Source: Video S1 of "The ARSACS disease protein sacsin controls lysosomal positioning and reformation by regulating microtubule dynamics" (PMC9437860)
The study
Sacsin is the very large protein mutated in the neurodegenerative disease ARSACS. The authors compare cells with and without sacsin, including knockout HeLa cells, patient fibroblasts and neurons cultured from knockout mice, to ask what the protein does for organelles and the cytoskeleton.

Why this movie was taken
It is the wild-type reference for a matching movie of sacsin knockout neurons. Cortical neurons from embryonic day 18 wild-type mice, grown on coated glass-bottom dishes, were labelled with LysoTracker (1 µM, 1 h), a dye for acidic organelles used here to mark lysosomes, then washed and filmed live. Single panel, one channel, shown with inverted contrast: dark means more dye. The red arrow marks a cell body; neuronal processes cross the field. The printed clock runs from 00:00 to 02:57, apparently min:s. The caption gives 60 frames/min, but the file holds about 351 distinct frames, so the exact interval is uncertain. Scale bar 15 µm.

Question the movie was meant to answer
Where are the labelled lysosomes in wild-type neurons, and do they move, how, and in which parts of the cell?

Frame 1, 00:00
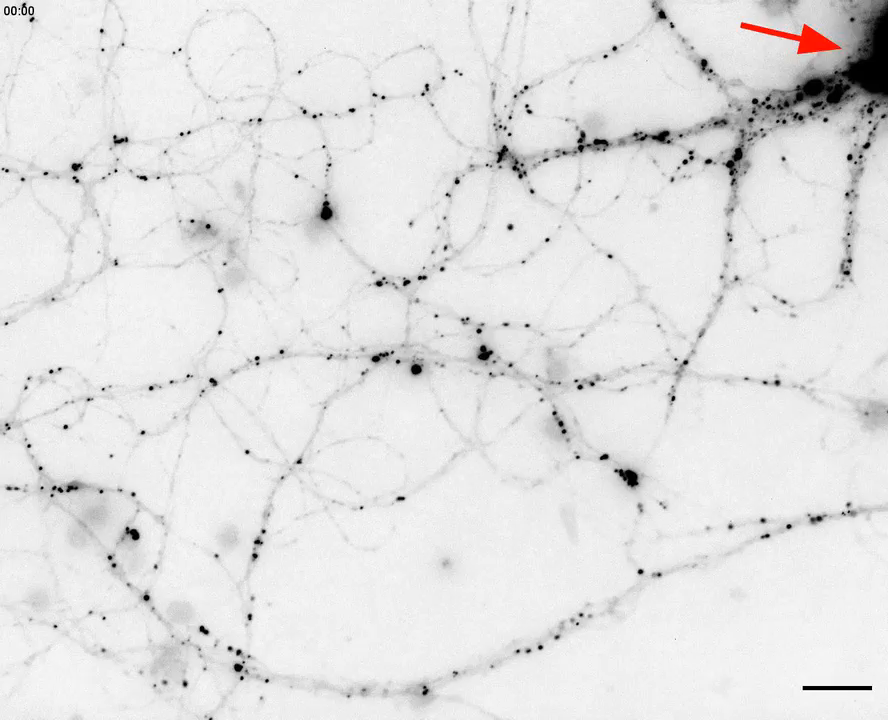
These cultured cortical neurons spread their degradative system over long, branching processes, with acidic organelles stationed far from the cell body. The V-ATPase pumps protons into each lysosome, and LysoTracker becomes protonated and trapped there, so the signal reports acidic lumens, including late endosomes and fused autophagic compartments as well as mature lysosomes. From other work, kinesins carry these organelles outward along microtubules and dynein carries them back toward the soma, where degradation is most active. Axonal microtubules share one polarity while proximal dendritic ones are mixed, so the same motors can produce different traffic in each. The movie tests how this transport runs when sacsin is present, as the reference for knockout neurons.

At the start, the neurons hold acidic organelles in every compartment, but unevenly. The soma at the arrow is so densely loaded that single organelles cannot be resolved. The thick, tapering processes leaving it, probably dendrites, contain crowded and clustered organelles, especially at branch points. The thin, looping neurites, probably mostly axons, carry small puncta spaced out singly or in short rows. This distribution shows that lysosomes reach distal processes, but one frame cannot tell which are moving, in which direction, or which are parked.

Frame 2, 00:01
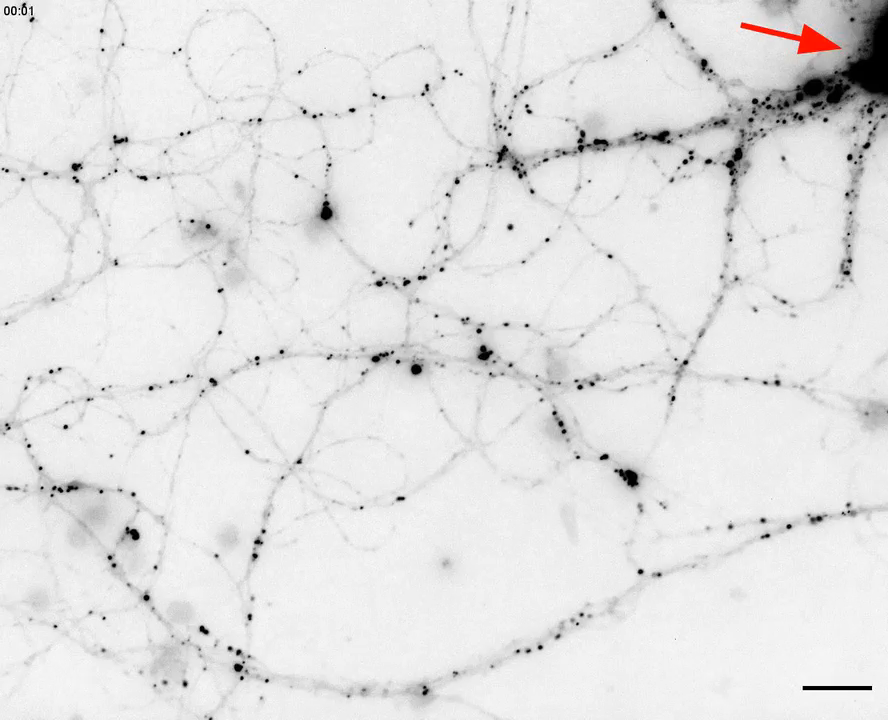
Over this first second, the neurons keep almost all their resolvable lysosomes in place, but at least one small organelle is already moving. On the thin branch running from an upper dendrite to the far end of the thick dendrite, a small punctum beside a larger one has gained a faint second image about 1 µm closer to that neighbour. Each picture blends about four seconds, so a displaced organelle appears for a while in two places; this is probably one lysosome making a short motor-driven hop.

About 98% of the detectable puncta still lie within 0.65 µm of where they began, including the short rows in thin neurites and the clusters at dendritic branch points near the soma. Opposing kinesin and dynein, docking to actin or the ER, or crowding could each hold them, and these frames cannot separate those causes. The blending also dims any fast-moving organelle and spreads it along its path, so quick runs are easy to miss, and one second is too short to call any lysosome permanently stationary.

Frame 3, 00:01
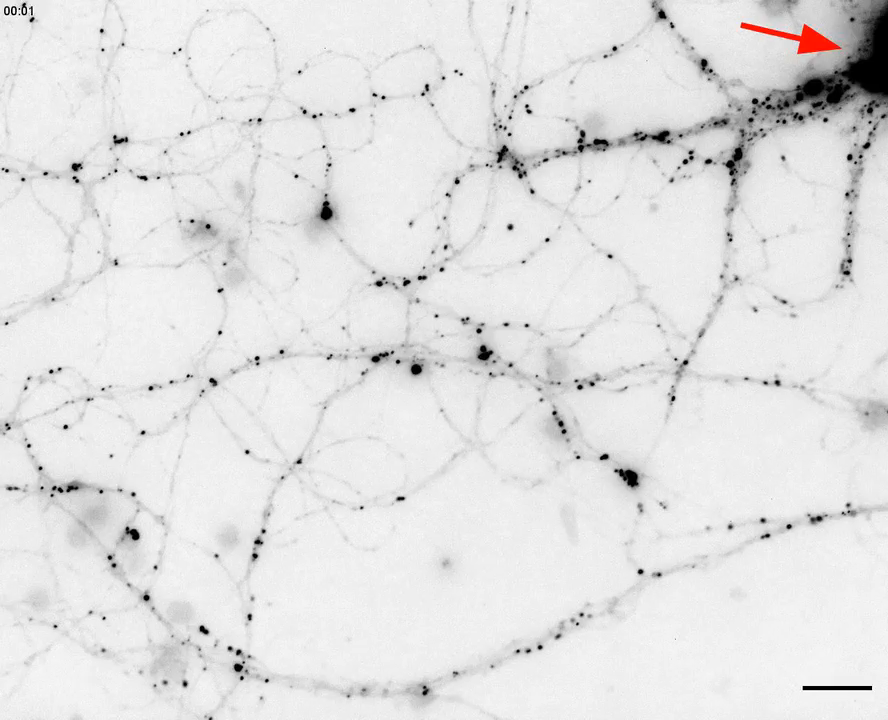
The neurons give no new information about transport here, because the movie shows the same one-second picture twice and no biological time has passed. The organelles at the dendritic branch point, those spaced along the descending shaft and the lone puncta in thin neurites therefore have to look alike. The small punctum that began to shift on the upper branch still shows its faint second image.

This matching pair cannot count as evidence for pausing or tethering. It shows only that the faint differences elsewhere, such as those in the crowded dendritic shafts, are too small to read as traffic. Telling parked from mobile lysosomes needs displacement across several new pictures.

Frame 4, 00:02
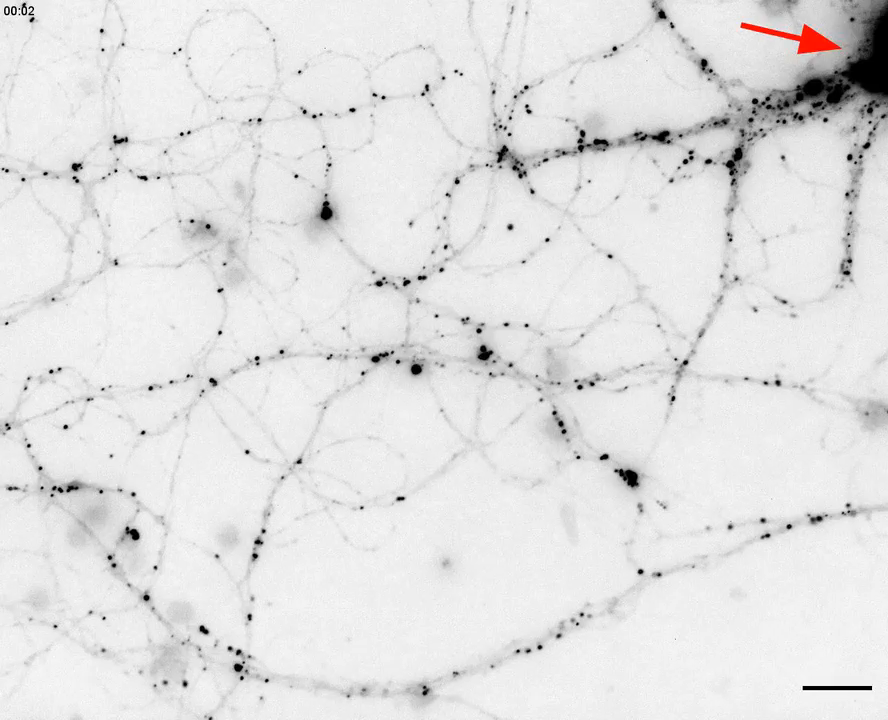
The neurons still hold most lysosomes where they were, while the small organelle on the upper branch continues its hop. It now appears as two weak images of similar strength about 1 µm apart, which in these time-blended pictures means that it has spent part of the recent seconds at each spot. A lysosome can therefore leave a resting place and shift within two seconds, even beside a larger neighbour that stays put.

About 96% of detectable puncta remain within 0.65 µm of their starting positions after two seconds, along the descending dendrite, at the branch points and in the thin neurites alike. Because sparse neurites are about as quiet as packed dendrites, crowding alone probably does not explain the stillness; tethering or inactive or balanced motors remain possible. Slow creep, fast runs dimmed by the blending, and exchanges inside the soma and dense dendrites could all be missed.

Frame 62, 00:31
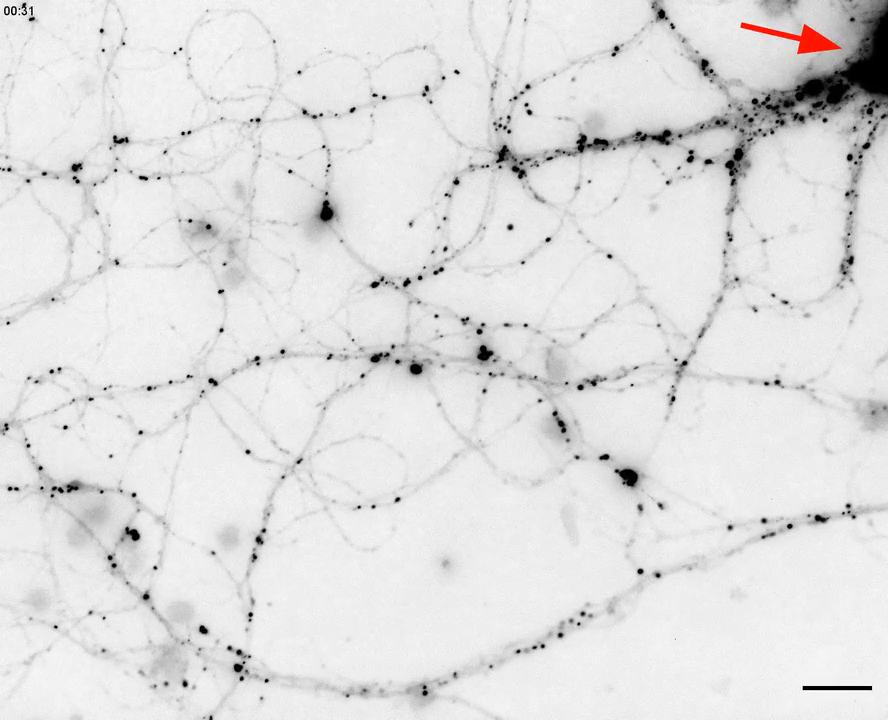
Over these 29 seconds, the neurons move a minority of their lysosomes and leave most parked: about 79% of the puncta spots are still occupied. In the neurite that crosses the tip of the descending dendrite, a small organelle leaves its resting place near 00:06 and runs about 12 µm toward that dendrite at roughly 1.7 µm/s, a speed that fits microtubule motors. Inside the descending dendrite, another creeps about 4 µm toward the soma in short steps. Kinesin or dynein could drive either, because dendritic microtubules have mixed polarity and dynein can carry late endosomes both ways there (PMC10035078).

Some large organelles shift too. In the twig beside the main branch point, two separate neighbours come together near 00:10 and stay as one larger body, by contact or fusion. The distal cluster beneath the descending dendrite also looks more compact. Parked puncta strengthen by nearly a fifth in this time, probably as focus settles, so part of that compactness may be optical. The packed soma still hides any exchange.

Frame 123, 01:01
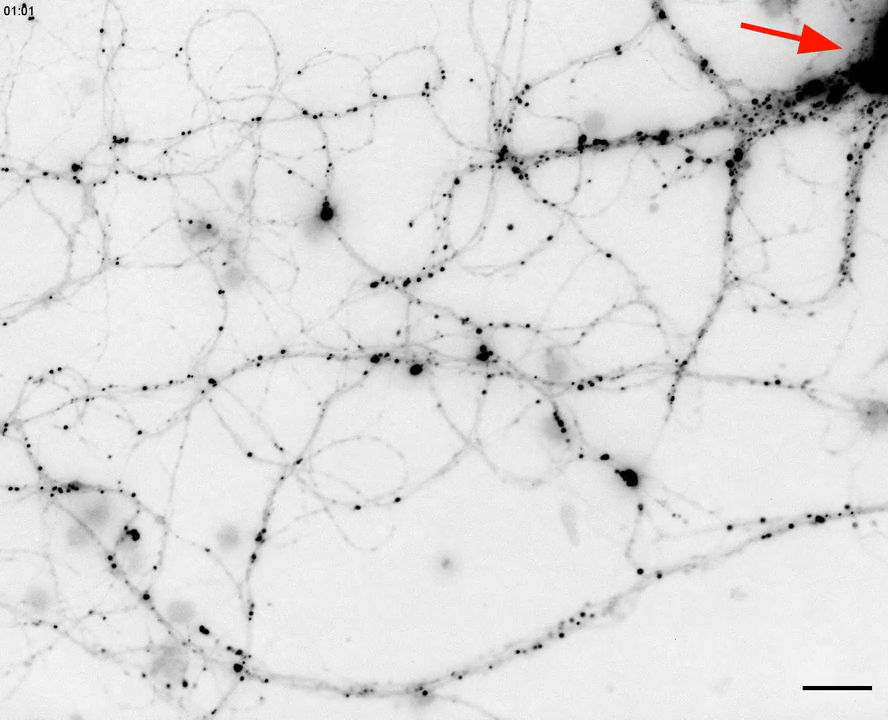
The neurons now show clear runs in more than one direction, beside a majority of lysosomes that stay put. In a neurite rising from the thick dendrite's far end, an organelle runs about 15 µm away from that dendrite at about 0.8 µm/s and pauses near 00:49. On the adjoining thin branch, a faint one travels about 20 µm the opposite way, toward the dendrite's end, at about 1.7 µm/s. In a second dendrite leaving the soma, one moves about 12 µm toward the soma between 00:46 and 01:00. Such runs and pauses fit kinesin and dynein acting on the same organelle population.

Shorter moves continue. On a curved thin neurite, two of three puncta draw together near 00:50 and read as one by 01:01, through fusion or mere contact. In the bundle near the descending dendrite's tip, small puncta condense into a tighter row beside a large organelle that does not move. The big bodies at the branch points hold, and so do several lone small puncta, so size alone does not decide mobility.

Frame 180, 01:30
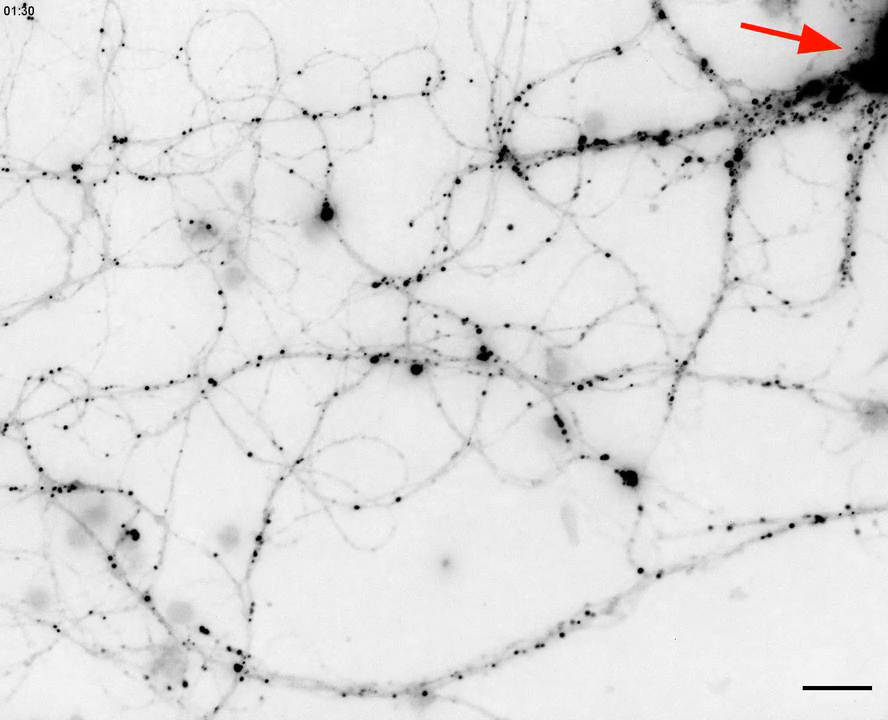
The neurons keep exchanging lysosomes between neighbouring branches around a framework of organelles that hardly moves. A lysosome resting on the thin branch beyond the thick dendrite's far end sets off near 01:17, follows a looping neurite for about 6 µm and stops by 01:25 beside a fainter punctum on the neurite hanging from that dendrite. One organelle therefore accounts for both the loss and the gain, which local dye loss or focus drift could not produce. Another runs about 12 µm toward the descending dendrite between 01:07 and 01:19, at nearly 1 µm/s. In the twig beside the main branch point, an organelle moves in two steps, with a pause of about 15 seconds, into the thick shaft by 01:26.

Elsewhere, three puncta on a thin neurite become two farther apart because one moves up beside a larger neighbour. The row near the descending dendrite's tip mostly persists, with its far member stretched out. The branch-point bodies have stayed within about 0.2 µm for 90 seconds, so tethering or confinement is likelier than a brief pause.

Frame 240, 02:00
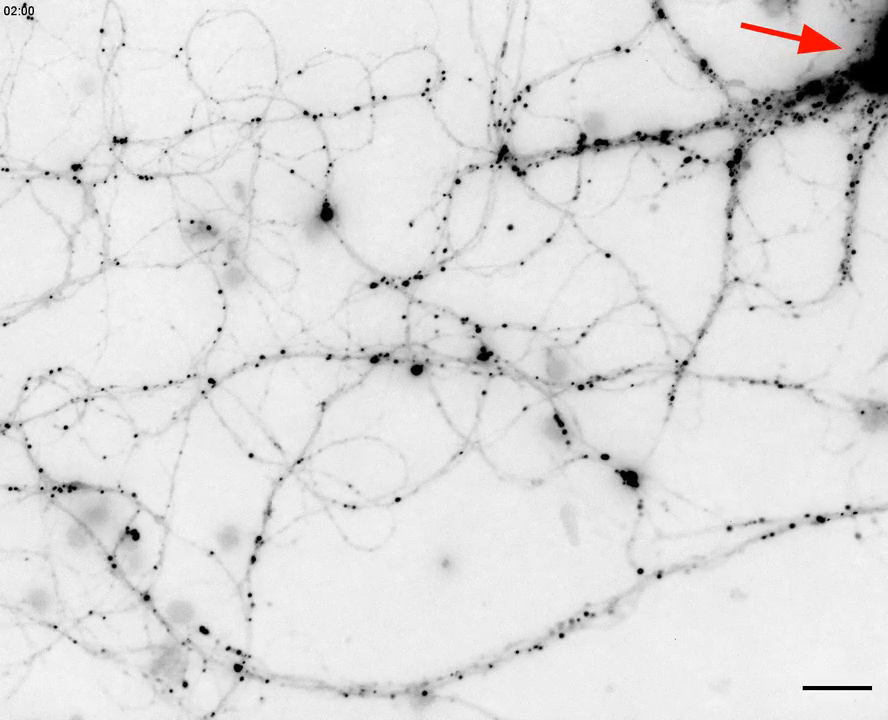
The neurons bring new lysosomes in from a neurite end while some touching organelles part. In a neurite rising from the thick dendrite's far end, one organelle runs about 14 µm toward that dendrite at about 1.1 µm/s and parks near 01:56. A larger one follows, pauses for a few seconds halfway, and is moving again at 02:00, drawn out as a streak by the time blending. In the twig beside the main branch point, a large body that had moved up to its neighbour separates into two between 01:40 and 01:45. Another organelle comes out of the thick shaft into the twig just before 02:00.

On the looping neurite, a single prominent punctum resolves into two at about 02:00. Such partings fit organelles that were only touching, or brief fusion followed by fission; dye alone cannot tell these apart. One of two neighbouring puncta has also left the thin process below the distal cluster. The big bodies at the main branch point have hardly moved, so mobility differs even among large organelles a few micrometres apart.

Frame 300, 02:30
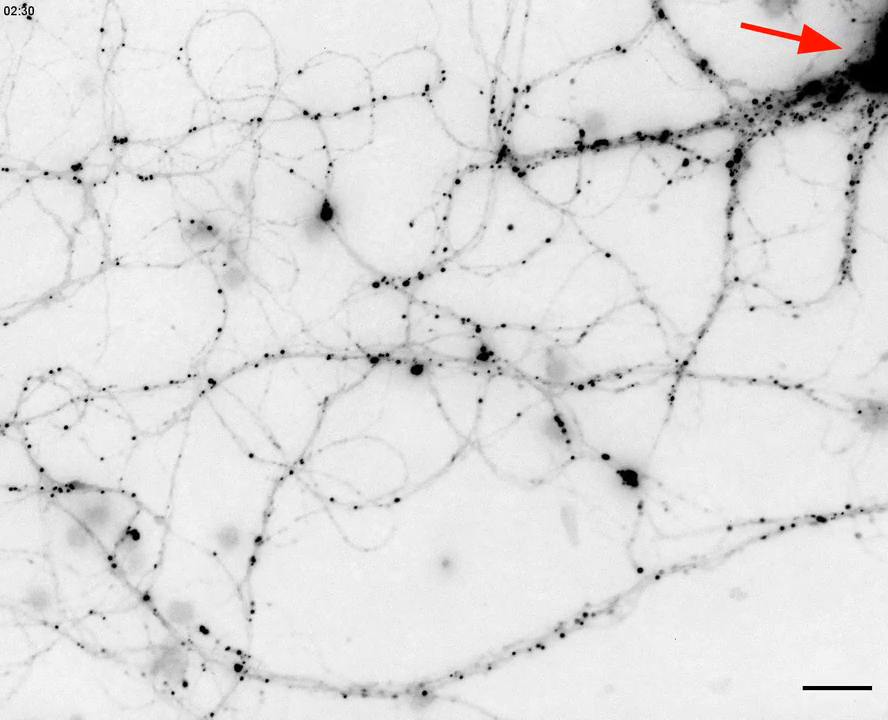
The neurons complete several runs, and the arrivals then park. In the neurite rising from the thick dendrite's far end, the second inbound organelle comes in at about 0.8 µm/s, slows near 02:14 and stops a few micrometres beyond the first, making a clearer row there. The total number of puncta around that dendrite end does not rise, however, so arrivals are roughly matched by departures or regrouping.

Elsewhere, an organelle leaves a group in a steep process below the central neurites and covers about 12 µm at about 0.8 µm/s, stopping near the crossing at about 02:11. Another runs about 13 µm toward the descending dendrite at about 1 µm/s. On the looping neurite, the two puncta that had been one are now about 5 µm apart, so they did not stay fused. More organelles line up in the twig beside the main branch point, fed partly from the thick shaft, and a punctum below the central cluster has shifted about 2 µm. Large branch-point bodies and many lone puncta still hold, consistent with tethering or confinement.

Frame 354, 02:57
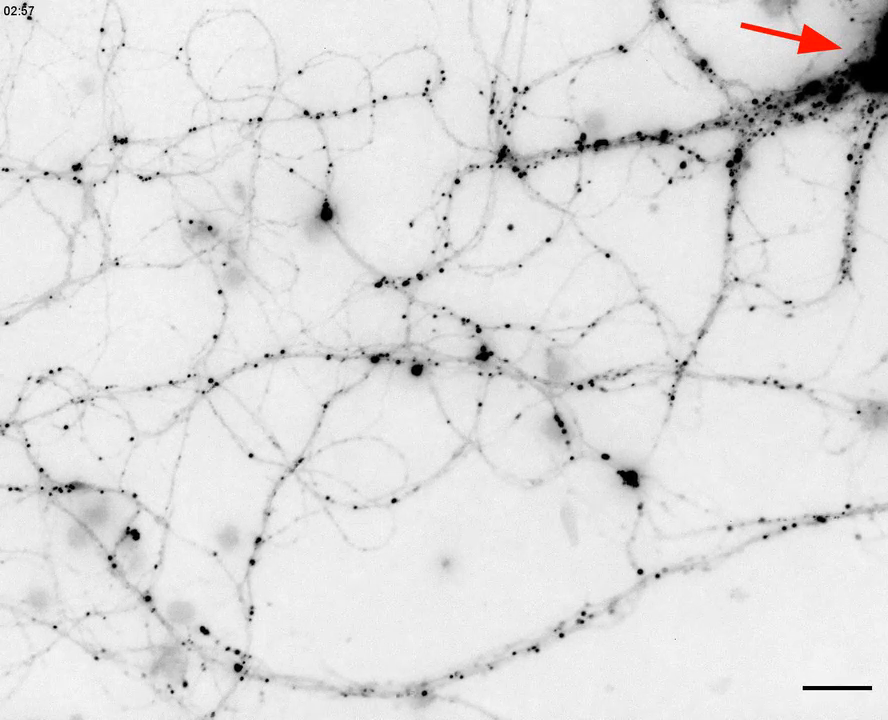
The neurons end the movie still mixing short runs, reversals and long pauses. In a neurite rising from the thick dendrite's far end, a small lysosome moves about 5 µm toward that dendrite, turns near 02:37 and travels about 9 µm back outward, so the same organelle probably engages motors of both directions. On the hanging neurite, a larger one steps about 2 µm away from the thick dendrite and returns within several seconds to rest beside its small neighbour. The row in the twig slides toward the main branch point and closes up, while the branch-point bodies hold.

About 60% of the spots occupied at the start are still occupied, more often for strongly labelled puncta (about 73%) than for weak ones (about 53%). Heavy organelles are therefore more often held, but not always. Labelling of parked puncta has stayed roughly level since the first minute, which argues against widespread loss of acidity. Lysosomes thus occupy soma, dendrites and thin neurites and move in both kinds of process; movement in the packed soma remains unresolved. Knockout neurons should be compared for placement, mobile fraction and pause length.

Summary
Cortical neurons keep acidic, degradative organelles along their whole arbor. V-ATPase acidifies the lumens, which trap LysoTracker, and from other work kinesin and dynein move such organelles along microtubules (PMC9452499). At 00:00 the soma is packed, probable dendrites hold crowded clusters, and thin neurites carry sparse puncta. By 00:02 about 96% are still in place, though one small punctum is already hopping.

Over each half minute about three quarters of the spots stay occupied. Beside this parked majority, single organelles run 10 to 20 µm at about 0.8 to 1.7 µm/s, pause for seconds to tens of seconds, and sometimes reverse. Examples are an outward run ending near 00:49, a somaward run in a dendrite by 01:00, a transfer between branches at 01:17 to 01:25, two inbound arrivals at 01:56 and 02:14, and a reversal near 02:37. The bodies at the main branch point barely move, while large organelles in the twig beside it join, part and slide.

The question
Largely answered. Lysosomes occupy the soma, thick dendrites and thin neurites. They move in thin neurites, twigs and dendritic shafts, in both directions along the same neurite, by intermittent runs between long pauses. Over the whole movie 60% of the starting spots stay occupied, more for strong puncta than weak ones.

Limits remain. The clock advances one second per new picture, matching the caption, but each picture blends about four seconds, so fast or faint runs are dimmed and undercounted. Movement inside the soma is unresolved. Axons are inferred from shape, and LysoTracker labels every cell, so the parent soma of most thin neurites is unknown. The motors are inferred from speed and direction. In the matching knockout field more spots stay occupied over half a minute (about 87% against 76%), but that is one denser field each and shows no effect by itself.

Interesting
1. Large organelles stay at the main dendritic branch point within about 0.3 µm for three minutes. Actin patches stall dendritic lysosomes, with myosin Va as a tether, in hippocampal neurons (PMC6669925); crowding or ER contact could also hold these. Confidence is high for the persistence, low for the cause. Test by tracking with an actin marker, then gently depolymerizing actin.

2. Pairs join and part. On the looping neurite two puncta read as one from about 01:00 and separate by 02:00; in the twig two bodies join near 00:10, and another body divides near 01:43. This could be transient fusion with exchange of contents, or simple contact. Confidence is high for the events, low for exchange. Test by loading two dextran colours and looking for mixing in LAMP1-labelled organelles.

3. Two organelles run in along one neurite and park within a few micrometres of each other near the thick dendrite's far end, while the local number of puncta stays about level. This could be capture at a preferred site balanced by departures, or chance. Confidence is high for the arrivals, low for a special site. Test by photoactivating LAMP1 nearby, with microtubule and compartment markers, in longer movies.

